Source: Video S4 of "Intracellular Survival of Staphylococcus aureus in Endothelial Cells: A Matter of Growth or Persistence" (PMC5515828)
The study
The authors infect cultured human endothelial cells (EA.hy926 line, derived from umbilical vein) with the methicillin-resistant S. aureus strain USA300, and follow the bacteria taken up by the cells over days using colony counts, microscopy and live imaging.

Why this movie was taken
It is a cropped region of a larger time-lapse field, chosen to follow individual infected cells. A confluent monolayer was infected with wild-type USA300 expressing GFP (multiplicity of infection 1) for 1 h, then washed; imaging started 1 h after infection. Gentamicin stays in the medium to kill extracellular bacteria. Green: GFP-expressing bacteria (maximum-intensity Z projection). Red: propidium iodide, which stains DNA of dying or permeable cells. Grey: transmitted light (median-intensity projection). Single panel; scale bar 50 µm. The printed clock (h:min:s) runs from 00:00:00 to 64:10:00 over 155 frames, about 25 min per frame, although the methods state one image every 20 min.

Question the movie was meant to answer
What happens over time to the bacteria inside individual endothelial cells, and to the cells that contain them?

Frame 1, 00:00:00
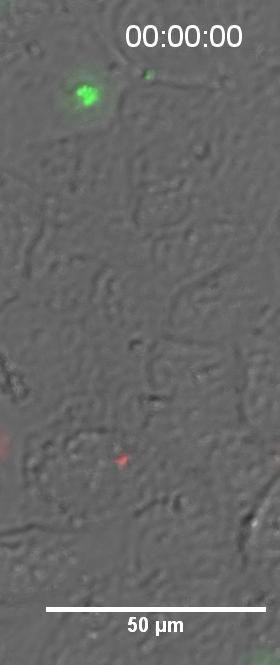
The endothelial cells form a flat, closed monolayer, the kind of sheet that lines a vessel, and a few of them now carry living S. aureus. In other work, staphylococci bind fibronectin through their surface adhesins, and fibronectin bridges them to α5β1 integrin, so that even these non-professional phagocytes engulf them. The bacteria start in a vacuole that normally matures toward a lysosome; there they may be killed, persist, or multiply, and in some cell types they escape to the cytosol. Gentamicin enters host cells poorly, so it kills bacteria outside while largely sparing those inside, and a killed host should expose its bacteria to the drug.

One hour after infection, one cell near the top holds a tight GFP cluster about 5 µm across, probably several cocci, which at about 1 µm each are too crowded to count. A much smaller GFP spot lies near a neighbouring cell border. Most cells here show no GFP, as expected at a low dose. The hosts look spread and intact, and no whole nucleus clearly takes up propidium iodide in this field. The compact propidium iodide spot lower down, only 3–4 µm wide, is too small for an intact endothelial nucleus; it is probably debris or dead bacteria. Whether the GFP-positive bacteria will grow cannot be told yet.

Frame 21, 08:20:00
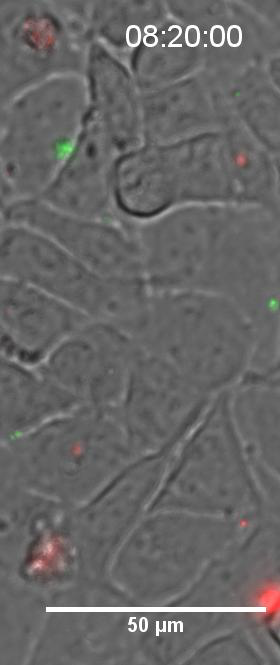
The main infected endothelial cell is containing its S. aureus. The GFP cluster stays compact, and its summed signal falls by about half, mostly in the first two and a half hours, before levelling off. Staphylococci growing freely in rich medium divide roughly every half hour, so unrestrained growth would have filled this cell. Killing would fit the loss, but a small cluster in a neighbouring cell, seen in an overlapping crop of the same recording, dims over the same hours, so lower GFP production, bleaching or a focus change could contribute. The bacteria are probably held in a vacuole: in primary umbilical vein endothelial cells, USA300-lineage strains stayed in LAMP-1-positive compartments (PMC7714425).

The host still looks intact and carries the cluster about 12 µm as the monolayer rearranges. Lower in the sheet a large cell rounds up by 05:50, is two blebbing daughters at 06:15, and both have flattened by about 07:30. The monolayer is therefore still dividing despite infection nearby. Other small GFP spots come and go, through cell movement, fading or focus, so they do not show spread.

The small propidium iodide spot noted earlier stays with this cell and goes to one daughter, which favours dead bacteria or DNA debris inside or stuck to it. Two shrunken, granular, propidium iodide-positive bodies, probably dead cells, are now present, and a brighter nucleus-sized signal lies at the edge. None shows obvious GFP, so their deaths cannot be tied to bacterial growth.

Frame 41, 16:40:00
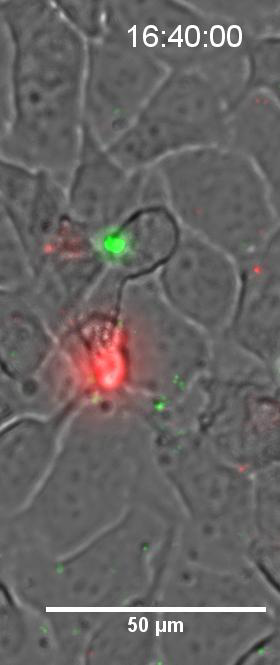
The main host's control of its S. aureus is probably weakening. The GFP cluster can be followed continuously: it is patchy and dimmest around 12:30, then its summed signal rises more than threefold from 12:55 to 16:40 as it becomes compact and bright. It probably holds more bacteria, or bacteria making more GFP; compaction in a thicker, rounding cell could contribute. No nucleus at the cluster clearly takes up propidium iodide, so bright bacteria do not yet mean a dead host.

About 25 µm away, another cell dies in steps. It blebs violently at 10:25, and by 10:50 it is a tight, lobed, dark-rimmed body with small round fragments nearby. It stays largely propidium iodide-negative, apart from a weak spot at its edge, until 15:50. By 16:40 it has collapsed into a granular remnant with a strongly stained nucleus. Blebbing and contraction hours before the membrane leaks suggest apoptosis followed by secondary necrosis. Only small GFP spots lie near it, so a low bacterial load, secreted toxins or unrelated death are all possible.

A separate, intact-looking cell carries dim, scattered GFP around 12:30–13:45, perhaps bacteria spread across several vacuoles or being degraded.

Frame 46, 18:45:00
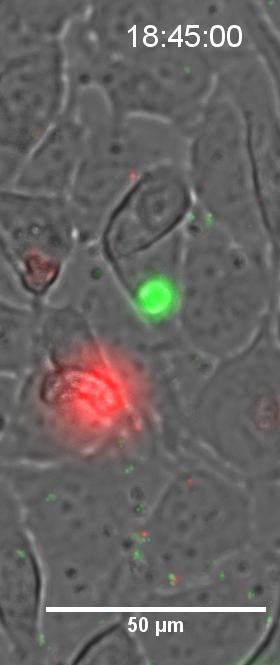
The S. aureus in the tracked cluster are now probably multiplying: the GFP body swells steadily from about 5 to 8 µm and stays intensely bright, which argues against the compaction I considered earlier. If it is a packed sphere, that is roughly a fourfold rise in volume, or about two doublings in two hours; glare could inflate this. Growth with gentamicin present suggests an intact host is still shielding the bacteria. The smooth, round outline fits cocci packed in one expanding vacuole, but a dense microcolony in the cytosol could look similar without a membrane marker.

The likely host shows no propidium iodide entry at the cluster. The cluster shifts away from the rounded cell into a flatter area beside it, so which cell holds it is uncertain.

The cell that died remains a leaky, strongly stained remnant with no bright GFP cluster. Neighbouring borders now cross its stained area and no gap opens, so adjacent cells are probably spreading under or around it.

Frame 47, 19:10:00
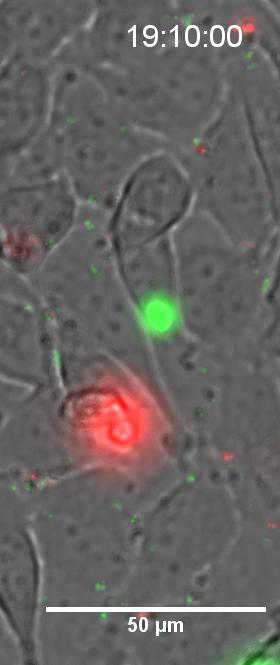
The S. aureus cluster stays bright and rounded at roughly 8–9 µm, so any growth over these 25 minutes is too small to separate from glare. That is compatible with continued slow multiplication and does not show renewed host control. Two borders run from the rounded cell body and converge around the cluster, which has moved about 4 µm away from that body. The bacteria could sit in a tapering extension of that cell or in a separate flat cell pressed against it. No propidium iodide appears at the cluster, so its host gives no sign of membrane leakage.

A second strong GFP signal is emerging at the lower edge, in or on a cell only partly in view. It was barely visible before, and its edge alone cannot separate arrival from growth. In the uncropped recording the colony beyond that edge enlarges from about 6 to about 20 µm between 17:05 and 19:10, so these bacteria are multiplying fast in their own host, and the tracked colony's slowing is not shared by all.

The dead cell's stained material has rearranged into a ring-like shape and shifted a few micrometres, probably passively as living neighbours move around it.

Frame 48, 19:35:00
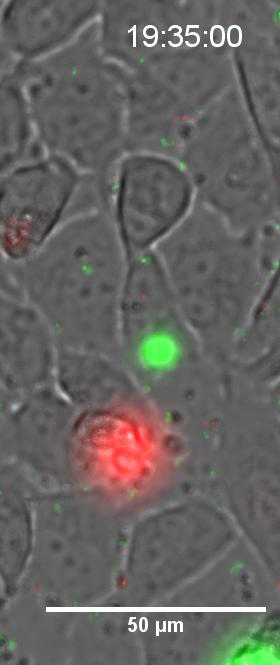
The S. aureus cluster is being carried along by its host more than it is growing. It stays a smooth sphere of about 8–9 µm, with no clear increase beyond glare, but moves about 8 µm farther from the rounded cell, which hardly shifts. The neighbouring dead remnant moves roughly 6 µm the same way, so this part of the monolayer is probably flowing or spreading; S. aureus has no flagella to move itself.

The rounded cell now has a closed, pointed lower end, and two borders diverge from that point to flank the cluster. The bacteria therefore more likely sit in a separate, flat cell than in an extension of the rounded one. That host still shows no propidium iodide entry at the cluster.

More of the second GFP-rich cell is visible at the lower edge, heavily loaded with bacteria. No propidium iodide is visible in the part that shows, so its death is not shown.

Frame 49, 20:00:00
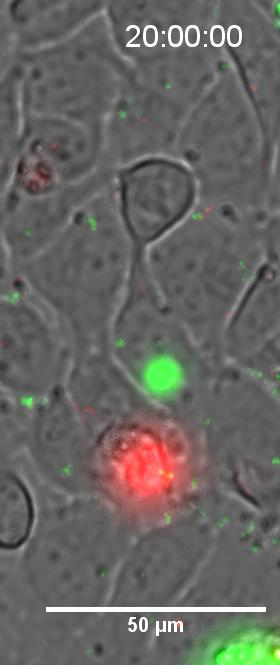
The infected host keeps its S. aureus enclosed while the sheet moves around it. The GFP cluster stays a smooth sphere of about 9 µm, so growth cannot be resolved over this interval, and it travels another 5 µm or so away from the rounded cell, which stays put. A clear border now sweeps beneath the cluster, separating it from the dead remnant. This supports a flat, living host distinct from the corpse, and that host shows no propidium iodide entry at the cluster.

The remnant shifts about 5 µm and gains two tiny GFP spots over its stained material. They may be bacteria in or on the corpse, where gentamicin could reach them, but projection could simply superimpose them.

In the upper left, a contracted cell appears to respread, losing its dark outline while its granular propidium iodide body moves with it. If it is the same cell, its rounding was reversible, and the stained material is probably engulfed or attached debris rather than its own nucleus.

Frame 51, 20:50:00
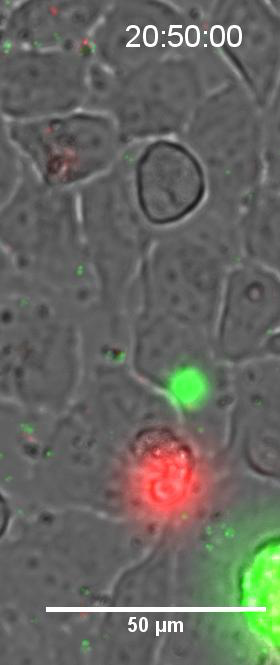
A second endothelial cell is now clearly packed with S. aureus: as more of it enters view at the lower edge, GFP fills a rounded body at least 25 µm tall with a smooth, dark outline. That is host-cell scale, far more than one small vacuole, so the bacteria fill at least a large, bulging part of the cell. The body moves about 20 µm into the field, so its appearance does not measure growth. Yellowish patches within it could mean some propidium iodide entry, but saturated GFP makes this unsafe to call.

The tracked cluster behaves differently, staying at 8–9 µm while drifting about 6 µm with its flat, propidium iodide-negative host. Infection outcome therefore varies from cell to cell.

The rounded cell nearby, which still had a thin stalk toward its neighbours at 20:25, is now a closed oval with no visible attachment, still excluding propidium iodide. It has been rounded since at least 09:10, far longer than ordinary mitosis, so stress, loosening or arrest is more likely.

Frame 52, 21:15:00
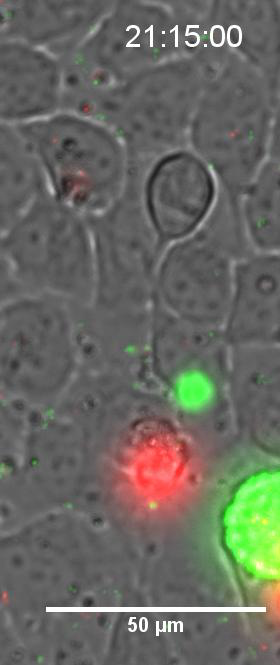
The heavily infected endothelial cell holds its S. aureus together as one packed mass, and its own barrier state is still unclear. As the cell moves about 16 µm farther into the field, the lower end of the GFP body comes into view: a scalloped, rounded mass about 25 µm tall, with a cell border continuing well below it. The bacteria therefore fill a bulging part of a longer cell, or a cell pressed against a neighbour. A propidium iodide signal appears just beneath the mass. It looks like a leaky nucleus pushed aside by bacteria, but in the uncropped recording it is a separate stained body that lay about 35 µm from the colony at 18:45 and closed to about 20 µm by 20:00. It is therefore more likely a dead neighbour against the infected cell, and it does not show that the packed host leaks.

The tracked cluster stays about 9 µm and nearly stationary, without propidium iodide at it.

The rounded cell tapers to a point that meets neighbouring borders, so it probably keeps a thin attachment.

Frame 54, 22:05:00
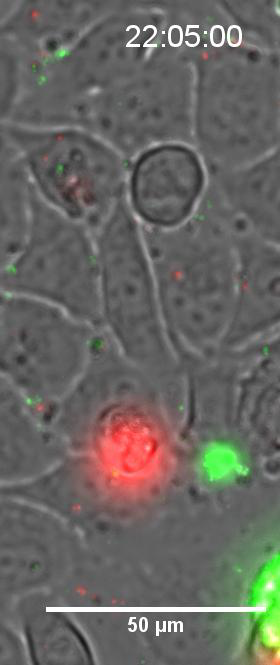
The S. aureus in the tracked cluster are probably losing whatever packed them into a sphere. By 21:40 two lumps, 1–2 µm wide, protrude from the GFP body, and by 22:05 it is irregular with a short beaded arm. A ruptured vacuole with bacteria reaching the cytosol would fit, as would a distorted vacuole or a colony growing unevenly; sharper focus could also expose lumps hidden by glare. Without a membrane marker, escape is unproven, and in primary endothelial cells related strains were found only in membrane-bound compartments (PMC7714425). The cluster still excludes propidium iodide and travels about 17 µm, while the dead remnant drifts the opposite way. The host's lower border, clear at 21:40, is no longer traceable.

Beside it, a cell seen rounded at 21:40 is a folded, lobed, propidium iodide-negative body with small round blebs at 22:05, so it is strongly stressed or contracting but still sealed.

The heavily infected mass shifts toward the lower edge and is less round. The propidium iodide signal overlaps it more, but as the two press together this still fits a dead neighbour and does not show a leaky host.

The upper rounded cell loses its taper and becomes circular. After more than twelve hours of rounding, ordinary mitosis is excluded; stress, arrest or detachment remain.

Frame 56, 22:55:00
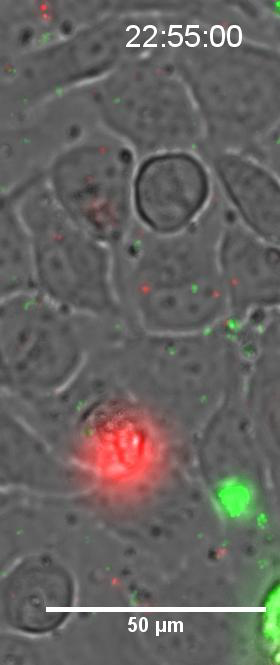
The tracked S. aureus colony is holding together, and only a few bacteria have separated from it. The beaded arm has become a distinct group of small GFP-positive dots, its centre going from about 5 to 8 µm from the colony's by 22:30 and staying there, while the main body stays compact at about 9 µm. This weakens my suggestion that the whole colony was losing its packing: a small vacuole could have split off, a few cocci could have escaped, or a separate group could simply have overlapped it. Both groups travel together, probably in one host, whose borders again taper around the main colony. Propidium iodide remains absent there, so no membrane leakage is evident.

The lobed cell beside it recovers: in an overlapping crop it has flattened in place by 22:30, still excluding propidium iodide, so its blebbing was a reversible contraction and not death. At the lower left, another propidium iodide-negative cell rounds up without bright GFP, so rounding does not require heavy infection. The heavily infected mass is leaving the field, so its leakiness can no longer be assessed.

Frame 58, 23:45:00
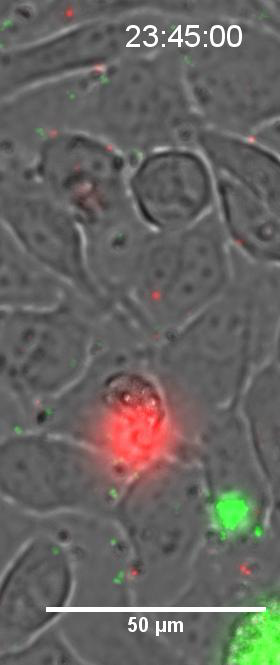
The tracked S. aureus colony is staying packed and its host still appears sealed: the GFP body remains about 8–9 µm, drifts only some 3 µm, and shows no propidium iodide. Its outline is now tapered, perhaps because the narrow host is squeezing it. The small group of bacteria beside it keeps its 7–8 µm spacing and does not visibly grow, so there is no sign of progressive escape.

The heavily infected mass moves back into view, with a ragged, granular margin where a smooth dark outline ran before. Bacteria may now be less tightly bounded by host membrane, but a different part of the mass may be showing. No separate propidium iodide signal is visible beside it here, so leakiness remains unsettled.

The upper rounded cell loses some of its dark rim and becomes angular where neighbours touch it, but it stays a compact body, so this is a change of shape and not clear respreading. The lower-left cell elongates. No division is seen in either. Living neighbours still press against the dead remnant.

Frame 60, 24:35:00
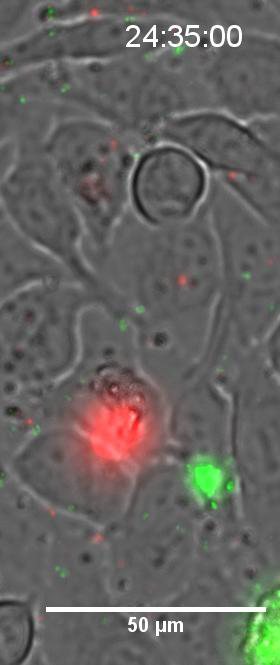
The S. aureus colony and its small companion groups behave as one linked unit inside a host that is still moving and shows no sign of leaking. The GFP body stays at about 8–9 µm but travels roughly 9 µm. The companions swing the same way around it, by about 20–30°, and the side group closes from about 7 to 5–6 µm. That shared turn makes chance overlap with another cell less likely, and the bacteria are not dispersing. Host movement or cytoskeletal forces probably turn the cargo, though tilt in the projected depth could account for the shorter spacing. No propidium iodide appears at the colony.

The upper rounded cell is circular and dark-rimmed again, still excluding propidium iodide. It has kept a rounded body for over fifteen hours without dividing, which fits stress or prolonged arrest, not a normal mitosis.

Living cell borders cross the dead remnant's stained area as it drifts about 5 µm, consistent with neighbours moving under or over it. The heavily infected mass and the lower-left cell are slipping out of view, so neither one's fate can be judged.

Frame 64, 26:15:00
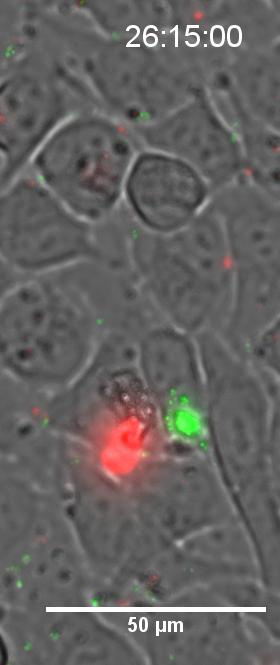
The tracked S. aureus colony begins to lose signal and its bacteria are now seen in more separate groups. Summed GFP, on a plateau since about 18:20, drops by roughly a quarter between 25:00 and 26:15, and the bright core narrows from about 8 to 6.5 µm; because the core saturates, the real loss may be larger. Two small groups sat beside the colony at first; by 25:25 several GFP dots, 1–2 µm wide, flank its upper side with more below, and by 26:15 they partly ring it, all within about 6–7 µm of the centre. Some bacterial killing, a fragmenting vacuole or a few cocci leaving the core would fit, and less glare would unmask dots already there; net multiplication does not fit. The host travels about 14 µm with the colony toward the dead remnant, and no propidium iodide appears at the bacteria.

The corpse's propidium iodide signal contracts from a diffuse patch of about 16 µm to an elongated, folded body of roughly 9 by 13 µm, suggesting further nuclear collapse or squeezing by neighbours, unless it merely turned or changed focus.

The upper rounded cell becomes polygonal where neighbours abut it, still excluding propidium iodide. Given its earlier reversals, lasting respreading remains unproven.

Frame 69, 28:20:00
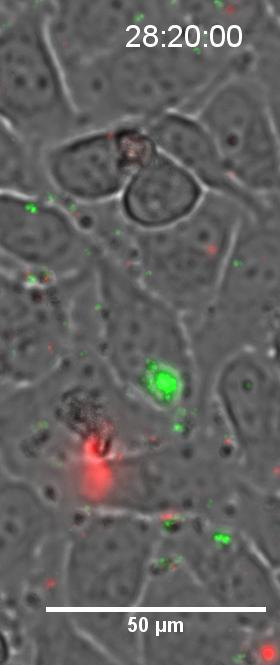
The tracked S. aureus colony stays contained while its host carries it about 10 µm, widening the gap from the dead cell. Its bright core and surrounding dots remain within roughly the same radius, and their number does not clearly rise, so the dispersal I proposed is not progressing. A small GFP group now about 10 µm away arrived from the far side of the host's border rather than being shed by the colony. By 28:20 the bacteria occupy the rounded tip of an elongated, propidium iodide-negative cell.

The corpse's stained DNA narrows, becoming a compact upper fold and a dimmer lower lobe, with a bright edge crossing between them from about 26:40. A living neighbour is probably covering part of it, perhaps beginning engulfment, although DNA breakdown or focus could also dim the lobe.

Higher up, the respread cell contracts again. Its granular propidium iodide body reaches its margin and ends up in the cleft against the rounded neighbour, which supports cell-associated debris over a nucleus. Whether it was expelled is uncertain.

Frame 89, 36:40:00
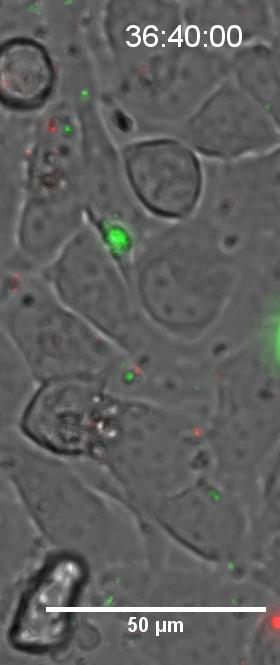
The endothelial sheet is probably clearing its dead neighbour. The corpse's diffuse propidium iodide signal is nearly gone by 31:15, leaving stained granular debris that fades more slowly. By 36:40 only a few refractile granules remain, inside or against a contracted living cell. Engulfment and lysosomal breakdown would fit, but nucleases in the medium could remove the DNA, or it could have detached. The upper cell's stained debris was not expelled: it lies within the respread cell at 29:35, then breaks into faint granules there, consistent with digestion.

The tracked host is probably gaining on its S. aureus. The colony is carried about 34 µm and its bright core falls from roughly 7–8 to 6 µm, while its summed GFP drops by about 40%. Squeezing in the narrowing host changes the colony's shape but would not by itself remove that signal, so bacterial loss or lower GFP production is likely. Small dots still trail along the stretched host at 34:35–35:00 and are hard to find by 35:25. Propidium iodide remains absent.

Another large GFP-rich body enters at the right edge. An overlapping crop shows that it is a second colony growing in place in a neighbouring cell, from about 9 µm at 28:20 to about 20 µm, glare included, at 36:40. At the same clock times, one host is reducing its bacteria while another is being filled. At the lower left, a cell turns thick and refractile without bright GFP or clear propidium iodide entry, so infection cannot be blamed.

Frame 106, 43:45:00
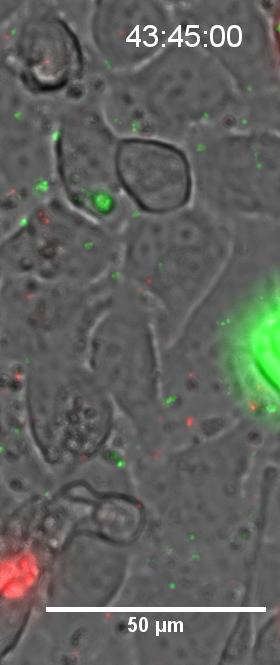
The endothelial sheet continues clearing its corpse. The contracted cell holding the debris relaxes into the sheet by 39:10, and the refractile granules remain as a cluster of dark vesicles in a spread, propidium iodide-negative cell at 43:45. This favours engulfment over detachment, though no lysosome marker confirms digestion.

The tracked S. aureus are still declining. Their core is now about 5 µm and their summed GFP has fallen by about another 40%, in a propidium iodide-negative host. Killing that outpaces growth fits better than stable persistence, though lower GFP production could contribute. Gentamicin left in the medium for days may help the host: it can accumulate slowly in cells and reach bacteria that stay in vacuoles (PMC5732358).

At the lower left, two rounded cells lie side by side at 42:30, either after a division or because one moved in. The lower is unstained at 43:20, and by 43:45 a strongly propidium iodide-stained, lobed nucleus lies at its place, so it probably lost its membrane barrier within 25 minutes, without a bright GFP colony; a corpse drifting in is possible. Its neighbour blebs and stretches against it but stays largely unstained.

The large GFP-rich body comes farther into view, and an overlapping crop shows it also grows, from about 20 to over 30 µm including glare, until bacteria fill its rounded host. No propidium iodide is evident there up to 43:45, although the glare could hide it.

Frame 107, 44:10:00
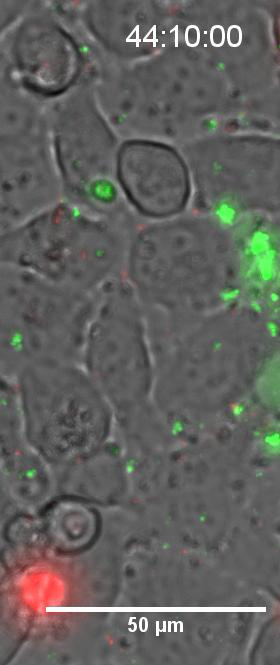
The large GFP-rich endothelial cell has burst, releasing its S. aureus over the monolayer within 25 minutes. Its continuous bright mass is replaced by separate clumps, mostly 2–6 µm wide, scattered along about 50 µm of the cropped edge, including over neighbours with no GFP there before. An overlapping crop that shows the whole cell confirms it: an intact, rounded body at 43:45, and clumps thrown in all directions at 44:10. Cocci cannot swim, so rupture and fluid flow explain this spread better than growth or migration. The smooth, dim GFP-positive body left among the clumps is probably a host remnant holding leaked GFP, though an out-of-focus mass could look similar. Any bacteria released should now meet gentamicin; clumps touching neighbours do not yet show reinfection.

The tracked colony stays about 5 µm wide in its propidium iodide-negative host, so the two infections end differently.

Beside the lower-left dying cell, the stretched, unstained neighbour rounds into a sphere about 13 µm wide, while the stained nucleus becomes more diffuse, consistent with advancing necrosis or defocus.

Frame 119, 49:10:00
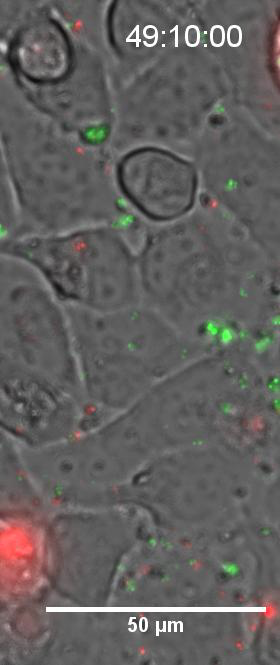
A second endothelial cell at the lower left loses its membrane barrier. The rounded neighbour of the first dying cell stays dark-rimmed and largely propidium iodide-negative until 47:30. By 48:20 a compact nucleus stains and the dark rim is lost, as expected if cytoplasm leaks out, and staining is stronger by 49:10. Meanwhile the first cell's nuclear signal fades, probably as its DNA degrades or drifts out of focus. Neither holds a bright GFP colony, so secreted toxin, a small bacterial load or uninfected death all remain possible.

The S. aureus clumps left by the burst thin out. The large mass is largely gone by 45:00, and smaller clumps keep changing position. In an overlapping crop, a faint propidium iodide-stained remnant appears at the burst site by 44:35–45:00, which supports death of that host. Gentamicin killing would fit the thinning, but so would washing away or uptake; nearby propidium iodide specks could be dead bacteria or DNA debris.

The tracked colony stays about 5–6 µm long but loses about another third of its summed GFP, carried about 13 µm at the tip of its host, which still excludes propidium iodide. Containment therefore continues there despite nearby deaths.

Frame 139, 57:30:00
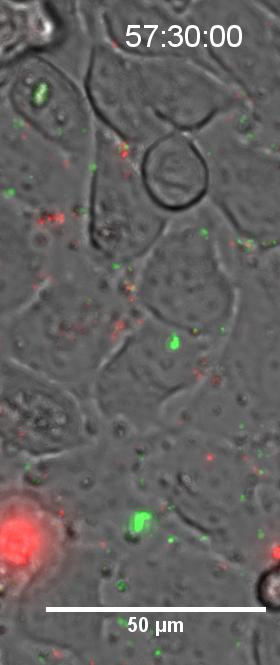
The tracked S. aureus are still contained and are losing ground. Their host, drawn out with the colony at its tip, pulls it upward until 53:20; by 54:35 the bacteria lie well inside a rounded host outline, and at 57:30 inside a smooth oval one. The cluster is narrower, roughly 3–4 by 5–6 µm, and its summed GFP is less than half its 49:10 value, while the host still excludes propidium iodide. Killing and breakdown of the bacteria fit this best. Reduced GFP production remains possible, but turning of a flattened cluster would change its outline more than its total signal.

The clumps left by the burst become sparser, with more small propidium iodide spots across the sheet, some touching GFP. This favours gentamicin killing, though not exclusively. A few clumps of 3–6 µm appear at new sites between frames, so they probably move in loosely attached or on mobile cells; reinfection is unproven.

The lower-left corpse keeps a strongly stained, now rounder DNA mass, while living borders cross it from 53:20 to 56:15. Neighbours therefore touch or cover it, but have not cleared it. The dark-rimmed cell higher up remains rounded and propidium iodide-negative, so prolonged rounding alone does not signal death.

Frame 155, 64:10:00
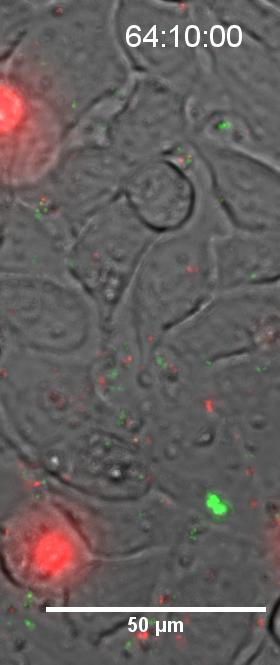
Another endothelial cell dies without containing a bright S. aureus colony. A granular, refractile cell beside the tracked host blebs violently, spilling over that host at 60:00, then rounds up by 60:50. It excludes propidium iodide until 62:55, stains faintly at 63:20, and has a strongly stained nucleus with a diffuse halo from 63:45. Blebbing hours before leakage resembles the first death in this sheet. Secreted toxin or factors from earlier lysis could contribute; so could uninfected death.

The tracked bacteria remain a dim cluster, shrinking to about 3 by 4 µm by 62:55, with summed GFP at most about a tenth of its plateau and no propidium iodide entering their host. They are still visible at 63:45, when drift has brought them to the crop edge, so their absence at 64:10 most likely means they left the field. The host has nearly cleared its visible bacteria; complete killing is not shown.

A second dark-rimmed cell rounds above the first by 60:50–62:05 and has respread by 64:10, again showing that rounding can reverse. The lower-left corpse keeps a compact, stained nucleus, still uncleared despite touching neighbours. A bright GFP clump about 5 µm wide moves in from the lower margin near the end, perhaps inside or on a mobile cell. If it came from the burst, gentamicin killing of the released bacteria is incomplete after 20 hours.

